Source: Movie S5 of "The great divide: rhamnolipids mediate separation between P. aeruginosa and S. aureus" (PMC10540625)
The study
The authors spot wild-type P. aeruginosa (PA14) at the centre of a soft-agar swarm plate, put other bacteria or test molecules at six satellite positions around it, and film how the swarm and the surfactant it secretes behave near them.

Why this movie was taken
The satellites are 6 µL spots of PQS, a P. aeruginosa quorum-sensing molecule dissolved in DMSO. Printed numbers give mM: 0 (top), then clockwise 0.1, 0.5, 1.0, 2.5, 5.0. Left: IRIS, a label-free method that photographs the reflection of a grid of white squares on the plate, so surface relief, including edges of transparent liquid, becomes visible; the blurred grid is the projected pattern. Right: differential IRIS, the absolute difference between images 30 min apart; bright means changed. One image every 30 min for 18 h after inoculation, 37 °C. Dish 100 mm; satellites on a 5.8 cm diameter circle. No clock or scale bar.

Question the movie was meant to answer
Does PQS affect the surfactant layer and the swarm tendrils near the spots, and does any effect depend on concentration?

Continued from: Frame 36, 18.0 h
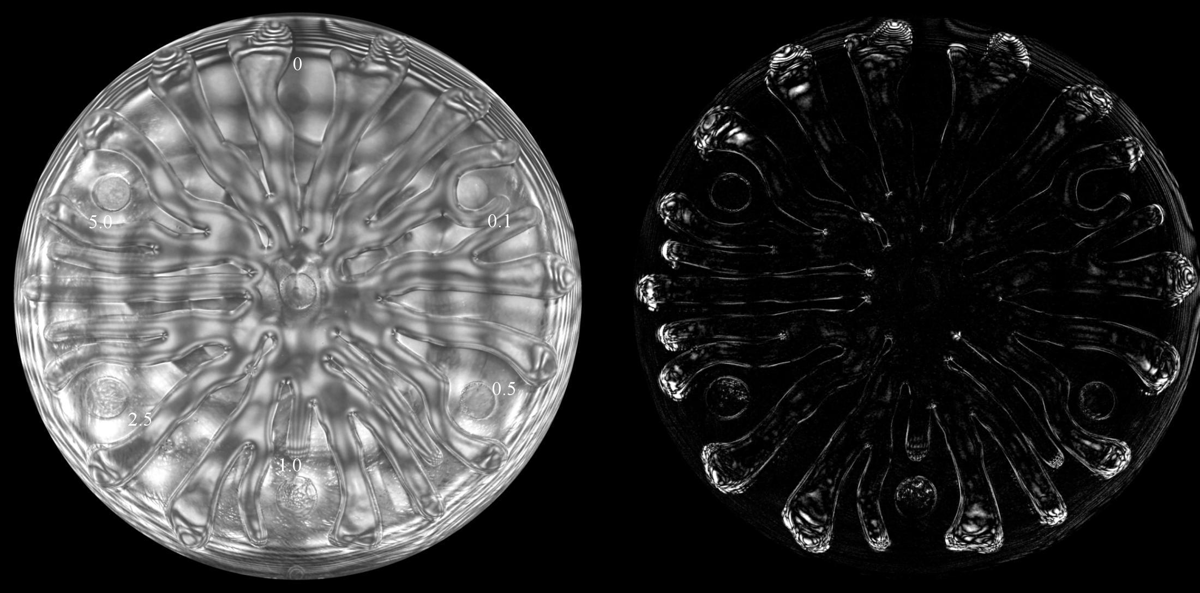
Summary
PA14 swarms as two coupled layers: a transparent liquid film, probably rhamnolipids and HAAs, that wets the agar, and cell-rich tendrils that advance inside it. The satellite drops soaked in by 0.5 h while the colony stayed within its inoculum. By 3.6 h it was spreading as a nearly round sheet with a lobed rim, probably through growth, water uptake and early wetting. Partial film edges appeared just outside the rim at 6.7 h, the rim budded at 7.2 h, and by 7.7 h a closed film edge encircled the branching cells. The film then advanced about 1.4 mm per half-hour, rising to about 2 mm, a few millimetres ahead of the splitting tips. It met the solvent control at 11.8 h and bulged forward around it, but slowed or stalled at the PQS spots from 12.3 h, forming bays. Tendrils curved past or slowed near several spots from 14.4 h. The film closed behind 0.1 mM by about 15 h, 0.5 mM at about 16 h, 1.0 mM by 16.5 h, 5.0 mM by 17.0 h and 2.5 mM at about 17.0-17.5 h, as tendrils neared the dish wall and their tips broadened.

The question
Largely yes for the film. At 12.3-14.4 h it passes the solvent control without delay but is held up at all five PQS doses. The barrier delays the front rather than stopping it, because the film rejoins beyond every spot. Dose matters: at 0.1 mM the film soon enters the footprint and fills it by 18.0 h, at 0.5 mM it stops near the margin, and from 1.0 mM it leaves a ring outside it; closure also comes later at higher doses, with little difference between 2.5 and 5.0 mM. For tendrils, an arm touches the 0.1 mM spot and another runs close to the control, whereas arms keep about 1.5 mm from 0.5 mM and 2-3 mm from the higher doses. This suggests dose-dependent exclusion but does not prove it: there is one spot per dose on one plate, few arms per spot, and no arm met the control head-on.

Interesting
First, tendrils stay clear of the 0.5-5.0 mM spots even after the film has closed around them (16.5-18.0 h). PQS is reported to repel tendrils (PMC10540860), and molecules that alter surfactant flow deflect them (PMC10327653). In the companion movie with PDMS, a silicone oil, the film also bends around the drops and tendrils stay short of them, so altered film flow can be sufficient without quorum sensing; it does not exclude PQS sensing here. Compare a *pqsR* mutant with wild type, and aim arms at control spots.

Second, the film keeps a lead of a few millimetres over most tips from about 8 to 12 h. Surfactant supply and cell advance may be coupled, or both may depend on a common water supply. The lead is clear; the cause of the coupling is a guess. Track both edges in an *rhlA* mutant given defined amounts of rhamnolipid.

Third, neighbouring arms stay separate for hours, and the short arm facing 1.0 mM already gains less than its neighbours at 12.3 h, well before it nears the spot. Arms may compete for cells and fluid, or repel each other through secreted factors. Separation is clear; the mechanism is uncertain. Label cells fluorescently to follow flow, and remove a neighbouring arm to see whether the short one resumes.

